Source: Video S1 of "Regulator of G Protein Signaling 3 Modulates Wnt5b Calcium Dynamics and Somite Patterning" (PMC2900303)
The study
The authors use morpholino knockdown, RNA injection and live calcium imaging in zebrafish embryos to ask whether Rgs3, a regulator of G protein signalling, takes part in non-canonical Wnt signalling during development.

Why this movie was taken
It is the wild-type reference for movies of knockdown embryos. One living embryo, injected at the one-cell stage with the calcium dye Fura-2, is held in low-melt agarose and seen in a dorsal posterior view, aimed at the developing somites and tailbud. Single panel, widefield. Each frame is a pseudocoloured ratio image (340 nm divided by 380 nm excitation): blue is low calcium, yellow/red is high. The text says the series spans the 3 to 13 somite stages. Image pairs were collected every 15 s over two hours; the file has only 128 frames, so the real time per frame is unsure. No clock, scale bar or labels are visible in the frames supplied, and which end is anterior is not marked.

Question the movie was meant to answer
In an unmanipulated embryo, does calcium change in the trunk and tail while somites form, and if so where, how often and for how long?

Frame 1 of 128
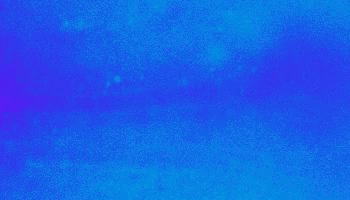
The embryo is extending its trunk and tail. Along the midline lie the notochord and the overlying neural tissue, flanked by paraxial mesoderm that segments into somites from head to tail, with unsegmented mesoderm and the tailbud behind. In zebrafish that mesoderm lengthens with little gain in volume, much of it by narrowing and compaction (PMC7612712, measured at later somite stages), and a new somite pair forms about every 30 minutes. Resting cells keep cytosolic calcium low by pumping it into the ER and out of the cell. Wnt5b, a non-canonical ligand, can act through G proteins and phospholipase C to make IP3, which opens ER channels and produces a brief calcium pulse. Rgs proteins speed GTP hydrolysis by Gα and so could limit how large or long such pulses are. The movie asks what release looks like when this control is intact.

At this moment the tissue is near rest: Fura-2 reports a low ratio everywhere, with no strong transient. The ratio is lowest along a band that is probably the axial midline, broadening at both ends, and slightly higher in the flanks; uneven tissue depth or yolk background could contribute to that gradient. A few small spots and one broader, faint patch beside the band are modestly raised. They may be weak or fading calcium release in single cells or small groups, but one frame cannot separate that from stable differences. Somite borders are not resolved.

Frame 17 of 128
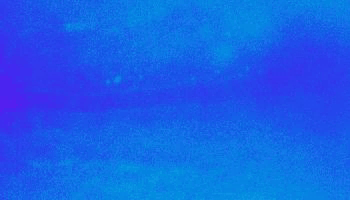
Small groups of cells raise calcium briefly, while most of the trunk and tail stays near rest. The clearest event comes at frame 4: a patch several times the area of a midline spot, where the axis meets the broad low-ratio region that is probably the tailbud end, shows a higher Fura-2 ratio for one frame and then falls back. The same site rises again at frame 7, about half as strongly, so the cells there probably released calcium twice. At frame 2 two smaller patches in the flank rise for a single frame. A local rise that is over within a frame or so, without movement of the neighbouring tissue, fits IP3-driven release followed by pumping better than a focus change. In precursor cells of the zebrafish left–right organizer at an earlier stage, calcium events last about 12 s (PMC10751931), so single-frame events are plausible. All are weak.

The midline pair and the broad patch beside the axis keep a raised ratio throughout. A pulse should decay, so these are more likely cells with a steadily higher ratio, or local differences in dye or depth.

The tissue itself is moving. The broad patch and the small spots near it shift along the axis while the pair barely moves, so the distance between pair and spots grows by 3–4%. Axis elongation could cause this, as could layers at different depths sliding past each other. Somite borders remain unresolved.

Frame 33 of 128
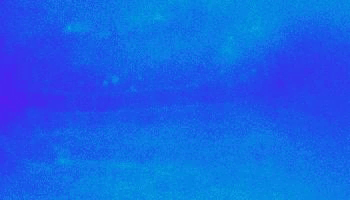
The trunk and tail mostly hold calcium close to rest, with no strong pulse. Just before the end, a small patch of flank lateral to the midline pair raises its Fura-2 ratio for a single frame (frame 32), which fits a weak, quickly cleared release. More slowly, a small group in the flank across the midline from the pair edges up through the interval and stays raised. That could be weak, sustained release, but a cell moving into focus would look the same. Faint points in the opposite flank are clear only at the end, so whether they mark the start of release cannot yet be judged.

The tissue keeps stretching along its axis. The broad patch and the small spots near it move one way while the pair creeps the other, and the gap between pair and spots grows by about another 5%. Lateral tissue on both sides shifts slightly toward the midline over the same frames. Lengthening together with narrowing fits convergence and extension better than sliding layers alone, although changes in depth could contribute. Extension is therefore continuing without any strong calcium pulse visible here. Somite borders are still unresolved.

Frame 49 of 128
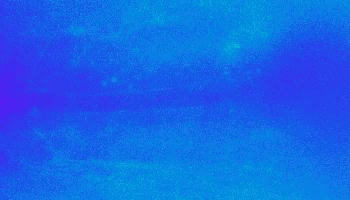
The trunk and tail remain near resting calcium, but the broad patch beside the midline drifts upward. Its Fura-2 ratio climbs gradually over the interval, and at the end a small, perhaps cell-sized, part of it stands out as the highest point. A slow rise could mean that release or entry is slightly outpacing the pumps in this group, whereas an IP3-driven pulse would be expected to rise and fall faster. The small peak might be the start of a pulse, but it is clear only in the last frames.

Other raised spots decline: the flank group across the midline, a spot in the patch's own flank and, late on, the midline pair. The pair is therefore less steady than I suggested earlier. Pumps may be clearing calcium from these cells, but the spots also blur, so cells slipping out of focus is at least as likely.

The axis keeps lengthening at much the same pace. The broad patch nearly stops, but the small spots on its tailbud side still move away from the pair, adding about 4% to the gap, so the patch's halt is local and not a pause of the whole axis. Lateral tissue in the patch's flank also continues to shift inward. Somite borders remain unresolved.

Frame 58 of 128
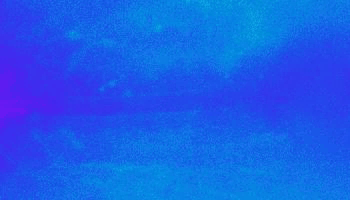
The trunk and tail stay near resting calcium, and the small peak in the broad patch does not grow into a pulse. Its Fura-2 ratio wavers, then fades into the patch by the end. Pumps may have cleared a weak local release, but a cell leaving the focal plane would look much the same, so I would not count it as a firing event.

The midline pair stays raised, and a third small spot beside it becomes clearer late on.

The flanks now show anatomy. Toward the end of the axis opposite the tailbud, an oblique line sharpens in the patch's flank, with a counterpart that mirrors it across the midline. Paired, mirrored lines across the paraxial mesoderm are probably a somite border, either newly formed or coming into focus. The spots near the patch keep drifting away from the pair, so elongation has not stopped, although the interval is too short to compare its pace.

At the very end the midline, flank spots and lines shift sideways together and the ratio falls across much of the tissue, while some flank spots sharpen. Such an abrupt, shared change suggests the embryo moved or was refocused, not that its cells all lowered calcium at once.

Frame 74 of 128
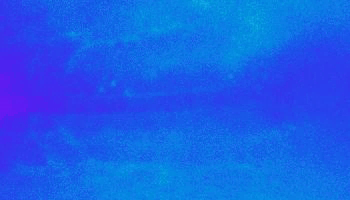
The trunk and tail stay close to resting calcium, with one brief exception. At frame 66 a small group lateral in the flank across the midline from the pair, about twice the area of a midline spot, shows a higher Fura-2 ratio for a single frame and is back to baseline in the next. Nothing around it shifts, so weak release quickly cleared by pumps is the likelier reading. The three midline spots instead keep their raised ratio and spacing despite small flicker, which supports a steadily higher ratio, or local dye or depth differences.

One cell-sized flank spot, distinct at the start, softens almost at once. It stood out just as the embryo moved or was refocused, so I would not count it as release. Across the midline, a small flank group wavers and is slightly higher at the end. The broad patch's tip also ends as a compact spot, too late to judge.

The mirrored oblique lines persist and sharpen, which strengthens their reading as a somite border. The low-ratio axial band has fine edges, probably boundaries of notochord or neural tissue. The axis still lengthens: spots near the tailbud move away from the midline spots by about another 3%, while the border creeps the other way.

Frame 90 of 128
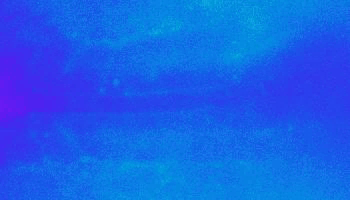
The trunk and tail remain close to resting calcium, but two regions of the same flank drift upward. At the inner end of the broad patch, the Fura-2 ratio rises unevenly from early in the interval and is highest at the close. A streak of tissue farther along this flank also brightens gradually. Release or entry may slightly exceed pumping in these groups, although focus or tissue thickness could do the same. Neither rise has the fast onset and decay expected of an IP3-driven pulse. At frame 78 a patch beside the opposite lateral strip brightens for one frame, too faintly to be sure of.

The compact spot at the patch tip does not develop into a pulse: it briefly appears as two points, then softens. Two midline spots persist, while the third blends into the fine axial edge late on, so its separate identity as a raised cell is less certain.

The mirrored oblique border stays sharp on both sides. The gap between it and the spots near the tailbud grows by about 2%, although the midline spots and patch tip separate only slightly. Elongation therefore continues, and measuring from the midline spots alone understates it.

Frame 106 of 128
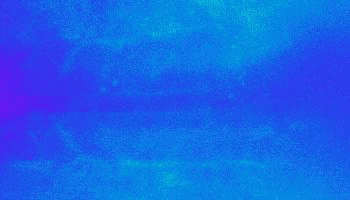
A group of cells just lateral to the strip that runs parallel to the axis, in the flank across the midline from the broad patch, starts the clearest calcium event of this interval. Its Fura-2 ratio climbs over about three frames from frame 103, jumps to a peak at frame 105 and has begun to drop by frame 106, while neighbouring flank stays flat. Several cells appear to take part, and at the peak the rise reaches the strip. Fast, local onset fits release outrunning the pumps better than a focus change, though it is still modest. A separate spot at the head end of the same flank rises for frame 103 alone.

The strip itself becomes more continuous. Its shape and persistence fit a tissue edge, perhaps the lateral border of paraxial mesoderm, better than signalling.

Segmentation is advancing. The first mirrored oblique border stays sharp, and a second, fainter line emerges in the pair's flank on its tailbud side, as a newly forming somite border would, although coming into focus could look similar. The border and the spots near the tailbud separate by about 3% more, so the axis is still elongating.

The broad patch holds its ratio at the inner end. The midline pair persists, fainter. A faint cell-sized spot appears in the axial band from about frame 100 and strengthens; its slow onset is unlike a pulse.

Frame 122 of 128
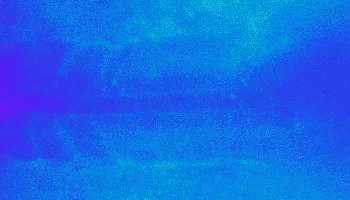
The cells lateral to the strip finish their calcium event. Their raised Fura-2 ratio stays high for a few frames, then falls steadily to its earlier level by about frame 113, while the strip beside them and the surrounding flank do not fall. With the rise just before, this is a complete transient: about two or three frames up, about eight down, some six frames at half height. Release followed by slower pumping back into the ER and out of the cell is the likely cause. Around frame 114 the same area, spread a little wider, rises weakly for a single frame. In the opposite flank the ratio drifts up modestly, too slowly and diffusely for an IP3-driven pulse.

Segmentation continues. The second oblique line beside the midline pair becomes distinct, roughly parallel to the first, and a fainter counterpart appears across the axis. Repeated, mirrored, evenly oriented lines added on the tailbud side are probably successive somite borders, although focus may affect when each becomes visible. The first border and the spots near the tailbud separate by roughly another 2%, so the axis still lengthens.

The spot in the axial band stays visible for most of the interval, so it is a longer-lived feature and not a brief pulse.

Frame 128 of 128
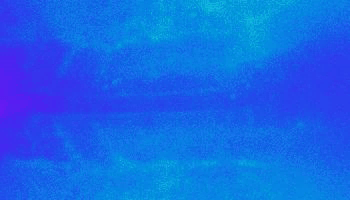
The cells lateral to the strip raise calcium again as the movie ends. Their Fura-2 ratio lifts gently from about frame 125 and is clearest in the last two frames, while flank on either side does not rise. The same group completed a transient earlier, so this is probably a repeatedly active site, but the new rise is weaker and the movie stops before any decay. The rest of the trunk and tail stays near resting calcium. The midline pair softens at the very end, and the spot in the axial band fades slightly.

The first mirrored oblique lines persist, as expected of a somite border. The second line on the pair's side also stays but blurs at the end. The interval is too short to show further stretching.

Overall, the embryo lengthens and adds at least one visible somite border while calcium stays low, broken by weak local rises. Most last a single frame; one, beside the strip, rises and decays over about ten frames. Their duration in seconds cannot be given because the frame interval is uncertain, and brief or deep release may have been missed.

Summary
Wnt5b can act through G proteins and phospholipase C to make IP3, which opens ER calcium channels. Pumps then restore low cytosolic calcium, and Rgs3 could shorten G protein signalling. In this wild-type embryo, Fura-2 reports near-resting calcium in most cells throughout, broken by weak, brief, local rises. The strongest single-frame rise is at frame 4, where the axis meets the tailbud end, and that site rises again at frame 7. Others occur at frames 2, 32, 66 and 103. A group of cells beside the lateral strip rises from frame 103, peaks at 105 and is back to baseline by about 113.

The axis lengthens through the whole movie. The gap between the midline pair and spots near the tailbud grows about 13% by frame 57. From frame 58 on, the gap between the first border and those spots grows about another 10%. Lateral tissue moves toward the midline, which fits convergence and extension. Mirrored oblique lines, probably a somite border, sharpen from about frame 50, and a second line emerges tailward from about frames 91–106. An abrupt shared shift at frame 58 was probably movement or refocusing.

At an even spacing over two hours, one frame would be about 56 s, but this is unconfirmed.

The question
Yes, weakly. Calcium changes while somite borders appear. Where: the tail end of the axis, scattered sites in both flanks, and most clearly the group beside the lateral strip. How often: about fifteen brief rises stand out from noise across 128 frames, most of them faint, with no brief falls of similar size, so noise alone is an unlikely cause. How long: most last one frame; the event at frames 103–113 takes two to three frames to peak and about eight to decay. In seconds this is uncertain, and 128 frames from a series taken every 15 s would omit many short events. Calcium events in precursor cells of the zebrafish left–right organizer average about 12 s (PMC10751931), shorter than even that interval. No rise can be tied to the formation of a particular border. The slow rise of one flank's ratio (compare frames 1, 74 and 128) could be depth, dye or tilt. In the companion rgs3 knockdown movie, single-frame rises are far broader and stronger, which fits Rgs3 limiting release, but that is one embryo each and the colour scales may differ.

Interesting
First, cells just lateral to the strip fire at frames 103–113 and begin to rise again at 125–128. This could be a repeatedly active site at the edge of paraxial mesoderm. I am fairly confident of the first event, less of the second. Confocal imaging of a ratiometric calcium reporter with a membrane marker, with and without an IP3 receptor blocker, would test it.

Second, the same midline area near the tailbud rises at frames 4 and 7. Deep cells there, possibly including Kupffer's vesicle, are candidates, but widefield imaging cannot say which. A reporter limited to that lineage would show it.

Third, the midline spots keep a raised ratio over most of the movie. They could be a stable cell type, dying cells or uneven dye. I am fairly sure they persist, but not of what they are. A nuclear marker, a cell-death dye and the separate 340 and 380 nm images would separate these.

